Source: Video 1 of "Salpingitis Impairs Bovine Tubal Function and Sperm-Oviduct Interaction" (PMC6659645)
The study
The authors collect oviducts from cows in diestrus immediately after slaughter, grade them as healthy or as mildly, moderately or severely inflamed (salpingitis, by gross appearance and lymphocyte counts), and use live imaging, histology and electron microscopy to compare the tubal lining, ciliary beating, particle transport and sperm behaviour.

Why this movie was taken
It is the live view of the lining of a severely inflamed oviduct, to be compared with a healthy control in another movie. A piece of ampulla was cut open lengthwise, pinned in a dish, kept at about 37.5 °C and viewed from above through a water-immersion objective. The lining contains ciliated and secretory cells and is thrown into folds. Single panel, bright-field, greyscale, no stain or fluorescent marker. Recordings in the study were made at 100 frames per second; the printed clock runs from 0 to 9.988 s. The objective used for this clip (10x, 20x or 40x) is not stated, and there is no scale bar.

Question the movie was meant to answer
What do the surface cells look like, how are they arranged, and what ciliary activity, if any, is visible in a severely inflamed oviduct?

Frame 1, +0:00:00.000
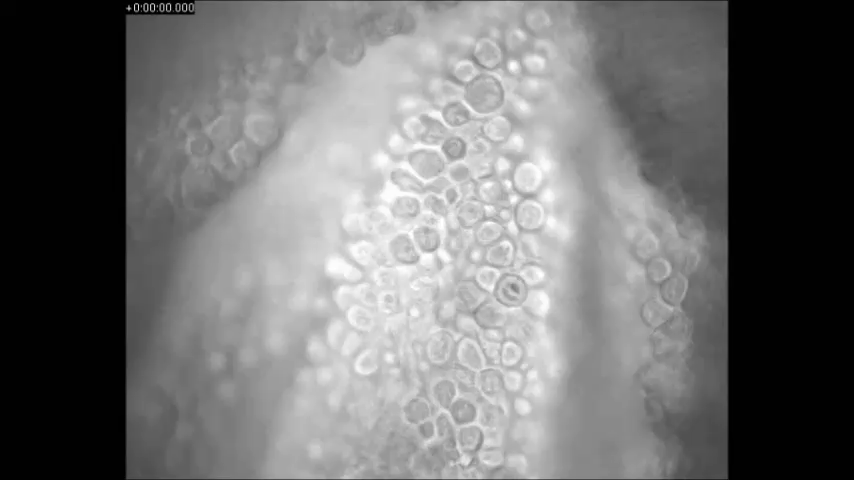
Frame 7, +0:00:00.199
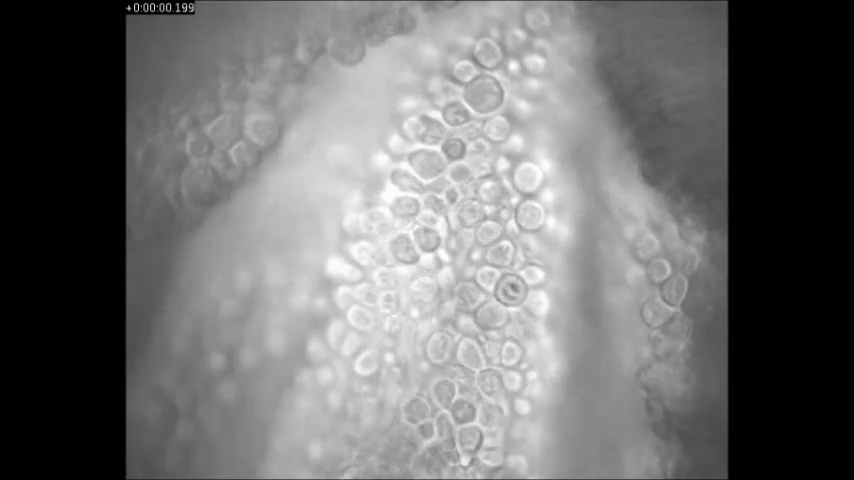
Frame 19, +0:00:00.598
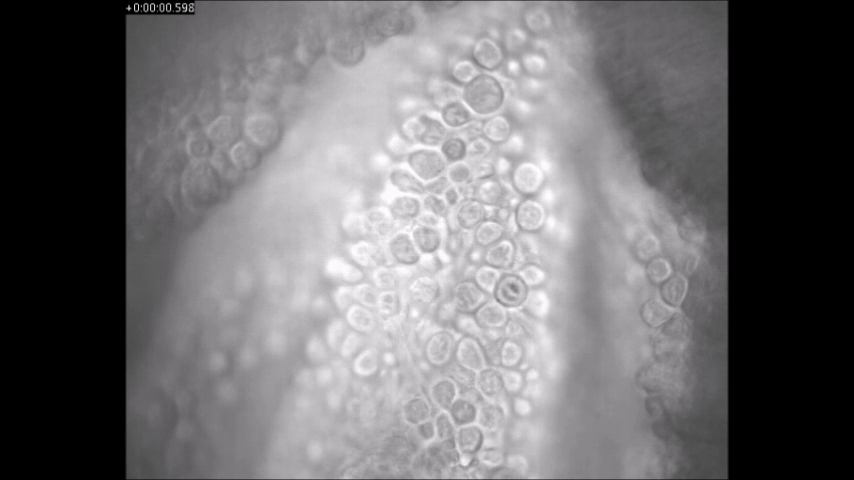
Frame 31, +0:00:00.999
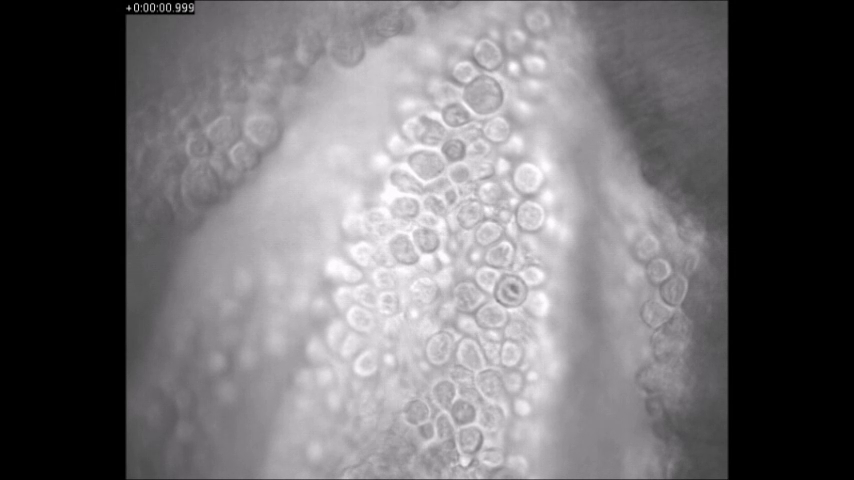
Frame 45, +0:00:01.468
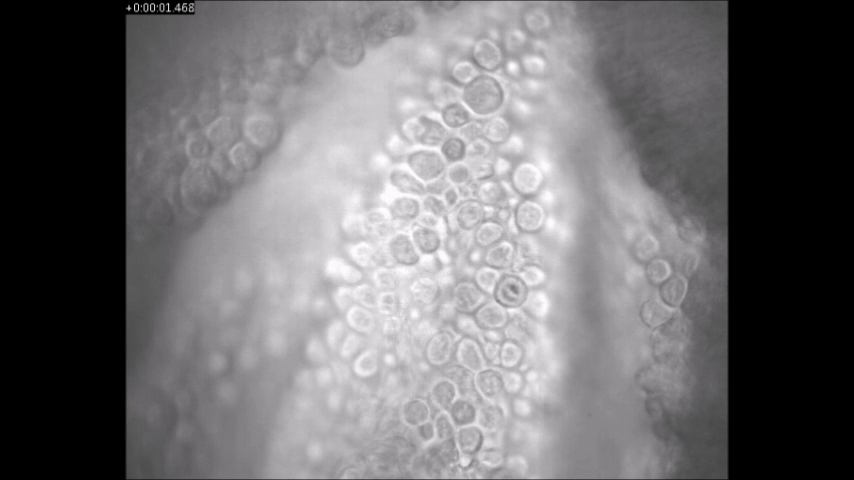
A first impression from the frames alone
Neighbouring motile patches repeat at different apparent rates. My notes give about 8 repeats per second for the granules in the wide recess, 11 beside the pear-shaped cell and 13-14 beside the oval cell, all only a few cell widths apart. Each patch holds its site for ten seconds and no wave crosses between them. Cilia normally entrain through shared fluid, so lasting detuning over so short a distance could mean that bulging passive cells break the coupling, or that surviving cells differ in beat control. If the rates fold back once around the thirty-view sampling, they would be about 22, 19 and 16-17 beats per second. That is inference. Neighbouring patches in the healthy clip also differ in apparent rate, so this cannot yet be called a disease effect.

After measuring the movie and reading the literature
Neighbouring cilia patches beat at different true rates
In this inflamed cow oviduct many, but not all, neighbouring patches of cilia beat at different steady rates (mostly about 12 to 25 times a second); the healthy piece shows the same, and similar patchwork beating is already described in mouse oviduct.

The severely inflamed ampulla still carries beating cilia between swollen, still cells. The first reader counted different apparent rates in neighbouring patches and suggested that passive cells, or altered beat control, had broken their coupling.

Limits first. Only 74 of 175 motile spots gave a stable, significant rate, and 25 of those cannot be placed securely on one side of the sampling fold. At about one cell width, 24 of 53 pairs beat together. The reader's picture of wholly independent patches is therefore too strong.

Detuning itself is real. The clip looks like uniform 30-per-second video, but its burnt-in clock shows frames taken unevenly from a 10 ms grid. With those times, clean test tones are always assigned correctly; with even times the alternatives tie. The gap by the pear-shaped cell beats at 19.0 Hz, as guessed; the strip by the oval cell at 13.5 Hz, not the guessed 16-17; the wide recess weakly near 23.8 Hz, not 22. Counted without choosing a branch, 47 of 75 pairs 30-45 px apart both differ in rate and lack coherence; in the healthy clip 97 of 134 do.

The interpretation fails its available tests. The healthy clip loses coherence at least as quickly, which meets the reader's refutation condition; the inflamed clip has more locked pairs, not fewer. Paths through marked bulging cells show no drop in coherence, 0.12 against 0.12 at 22-30 px, though few places could be tested and a small shielding effect remains possible. Some bulging cells are rocked periodically, 8 of 12, and 5 of those 8 match an adjoining site; 3 of 30 control discs also rocked. That is a hint, not a result.

What is seen is a patchwork of rates in one inflamed and one healthy piece. Why each patch keeps its rate is untested: weak fluid coupling between cells with different set-points is the likeliest reading. With one animal per condition and no scale bar, nothing wider about disease follows. The lower inflamed median, 17.0 against 20.2 Hz, agrees with the paper's Fig. 6c, and its Fig. 6d already plots variation of rate rising with grade.

The pattern is in print: mouse oviduct cilia form patches whose neighbours beat at distinct frequencies (PMC4538602), and zebrafish epithelia show stable frequency patches with only local synchrony (PMC9940908). What remains new is a modest count in cow tissue.

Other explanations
(1) Sampling artefact, one shared true rate: about 2%. Folding cannot turn one rate into several folded rates; 55/75 pairs at 30-45 px differ in folded rate.

(2) Bulging passive cells break coupling: about 8%. Test run with the hand-marked cells' rims excluded. Through a marked cell against clear path: 0.12 [0.10-0.20] vs 0.12 [0.10-0.14] at 22-30 px and 0.10 [0.07-0.16] vs 0.09 [0.08-0.11] at 30-40 px. No loss seen, but only 11 and 14 blocks, and too few pairs at 15-22 px (n=28), so a small effect is not excluded. Across any static ground, coherence was higher in the inflamed clip (0.20 vs 0.12 at 22-30 px) and not different in the healthy clip (0.08 vs 0.09). Static ground is not proof of a bulging cell.

(3) Inflammation desynchronises surviving cells: about 10% for desynchronisation. The inflamed clip has more, not fewer, locked pairs (14/75 vs 8/134 at 30-45 px). In its favour, inflamed rates are lower (median 17.0 vs 20.2 Hz over stable sites) and pixel CV higher (0.21 vs 0.16), as the paper reports; one clip each, so the spread remains open.

(4) Overlapping layers at different depths: may explain multi-line or broad boxes such as (390-430,365-400); not separable in a single focal plane.

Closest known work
Nearest: PMC4538602 (opened, passages read), live mouse oviduct: cilia are organised in patches of different sizes and neighbouring areas beat at distinct frequencies; it cites the same in vitro (Shi et al. 2011, not read). Same: detuned neighbouring patches in ampulla. Differs: mouse, OCT, no salpingitis. Left as new: only pair counts and coherence in bovine tissue, and recovery of rates from the clip's clock.

PMC9940908 (opened, passages): zebrafish nose and brain; stable frequency patches, local synchrony only, coherence dropping at about 20-30 um. Same pattern, other tissue.

PMC6467870 (opened, passages): human airway cultures; coordination length longer in cystic fibrosis than healthy when mucus is present. Similar direction to the longer locking here, untested.

PMC9680496 (opened, passages): review of ciliary coordination and metachronal waves; no local detuning passage found.

PMC6659645 (source): CV of CBF only.

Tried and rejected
Peaks at 28-31 Hz: image of slow drift or codec change. First clock reading misread 1, 7, 8; fixed. Healthy regions at 4-6 Hz look like folds of 24-26 Hz but the full-clip peak chose the low branch while halves chose the high one; 15 healthy and 6 inflamed stable sites sit below 10 Hz, so their true rates are unsettled. Regions grown by frequency are circular for a detuning claim; replaced by frequency-blind sites (a first run failed). First barrier test lacked rim exclusion and distance matching; replaced. Particle streak at (530-600,360-470) and box (505-545,305-335) gave no beat line. My earlier statement that the pear-shaped cell rocks with an adjoining patch failed the adjacency check and is withdrawn.

